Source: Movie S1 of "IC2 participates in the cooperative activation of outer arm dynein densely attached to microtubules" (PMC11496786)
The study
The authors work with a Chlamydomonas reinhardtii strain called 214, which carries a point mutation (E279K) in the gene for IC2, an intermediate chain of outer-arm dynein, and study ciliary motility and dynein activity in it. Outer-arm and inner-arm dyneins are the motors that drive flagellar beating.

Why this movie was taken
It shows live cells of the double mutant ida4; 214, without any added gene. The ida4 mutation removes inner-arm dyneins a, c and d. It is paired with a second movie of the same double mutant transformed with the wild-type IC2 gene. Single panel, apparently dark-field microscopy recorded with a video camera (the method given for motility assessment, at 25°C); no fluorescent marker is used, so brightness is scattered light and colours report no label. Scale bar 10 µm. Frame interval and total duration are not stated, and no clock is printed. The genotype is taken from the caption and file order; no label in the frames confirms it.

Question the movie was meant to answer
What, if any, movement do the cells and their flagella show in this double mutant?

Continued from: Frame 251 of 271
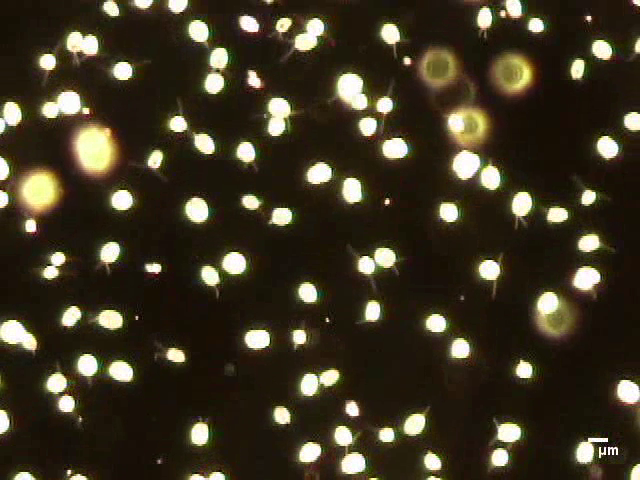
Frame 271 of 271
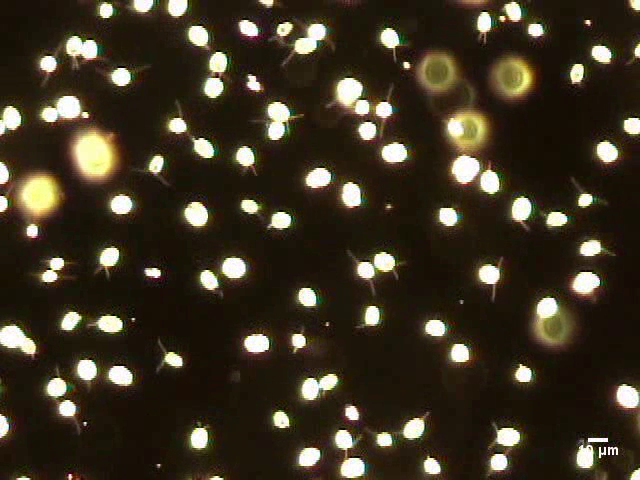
The double mutant ends the movie as it began, with flagella that are assembled but not beating. After a shared slide of about 2 µm, over by roughly frame 258, the population settles; no cell swims away, and most followed flagella, including straight opposed pairs, keep their poses.

One cell in the lower left is an exception. Its flagella change from a hooked, folded outline to a straighter, splayed V, mostly between frames 258 and 264, then hold, while the body turns slightly and shifts only about 1 µm. This is the cell that moved about 4 µm during the focus excursion, and it had held a splayed pose until then, so its flagella were folded unseen and are now opening back toward their earlier shape. Elastic recoil, or release of stuck tips, fits such a single return well; residual dynein sliding or rotation of the cell remains possible.

Across both areas, outer arms carrying mutant IC2 apparently cannot sustain the alternating bends of a beat without inner arms a, c and d. The paired movie supports tying this to IC2: with the wild-type gene, roughly one followed cell in seven travels more than 0.5 µm per frame, whereas none does in these last 14 frames. Most rescued cells also stay put, however, so adhesion or poor health may add to the stillness here.

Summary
*Chlamydomonas* swims by bending two flagella, in which outer- and inner-arm dyneins slide neighbouring microtubule doublets in alternation. In ida4; 214, inner arms a, c and d are missing and IC2 at the outer-arm base is altered. Throughout the movie, cells carry assembled flagella that mostly hold straight, opposed, splayed or curved poses.

In the first area (frames 1 to about 124) no cell swims away, though a few flagella change shape and about a fifth of the cells creep more than 2 µm, the furthest nearly 10 µm. A stage jolt of about 5 µm at frames 113-120 starts no beating. The stage then carries the population to a second area (about frames 127-136); bodies smear and flagella become unresolvable, so slow swimming could not be judged there. Once settled, by about frame 142, the second area is equally stalled. A jolt at frames 202-205 is followed by no visible beating. Flagella blur with defocus (about 215-249) and are sharp again by 251. One flagellar pair straightens at 258-264. Times are frame numbers because the interval is not given.

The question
The cells do not visibly swim, and their flagella show no repeated beating. The movie answers this clearly for propulsion and regular strokes: frames 1-124 and 142-212 show two separate areas with most flagella holding sharp poses, and frames 251-271 confirm it. In stretches of about 15 frames almost none of roughly 100 followed cells moves more than 0.5 µm per frame; the one exception, around frames 90-98, is a single shift away from a neighbour. In the paired movie with wild-type IC2, 5 or 6 of 34-44 do, covering up to 13-19 µm. The movie answers only partly for complete immobility, because slow shape changes and small displacements occur (around frames 1-35, 35-60, 86-120, 157-186 and 258-264), and weak twitching may go unseen. Outer arms with mutant IC2 therefore apparently cannot sustain a beat without inner arms a, c and d, and the swimmers in the paired movie support IC2 as the cause. Most rescued cells also stay put, so adhesion may contribute. The movie does not show whether the outer arms are present but inactive.

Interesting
1. A few flagella bend or straighten once, and at least two return toward an earlier shape: one gains a bend by frame 170 and loses it by 186, and one pair that folded unseen during defocus reopens at 258-264. No cycle repeats. Residual dynein sliding is possible, but so are recoil, flow, rotation or tips stuck to glass; my confidence in a motor cause is low. In one cell (frames 103-120) the body clearly leaves flagella that stay in place, which favours sticking. High-speed imaging of pipette-held cells, or demembranated axonemes with and without ATP, would test it.

2. Many cells hold straight flagella in opposite directions, and some bodies creep steadily. In other work, cells with paralysed flagella still glide on glass, pulled by intraflagellar-transport dynein at about 1 µm/s with a flagellum leading [PMC3679542]. Several cells here do move along their own flagella, but among the movers whose flagella could be measured, about half did so, no more than expected by chance, and in the first area movers share a preferred direction, which suggests some local flow. Gliding therefore remains a guess. Timed tracking on non-adhesive glass and inhibition of the transport dynein would help.

3. Many cells sit in touching pairs or groups, and a few separate (about frames 86-103 and 170-201). Paralysed mutants can hatch poorly from the mother wall, so these could be unseparated daughters; crowding or stickiness is equally plausible. Counting clusters beside rescued cells at matched density, with and without autolysin, would distinguish these.

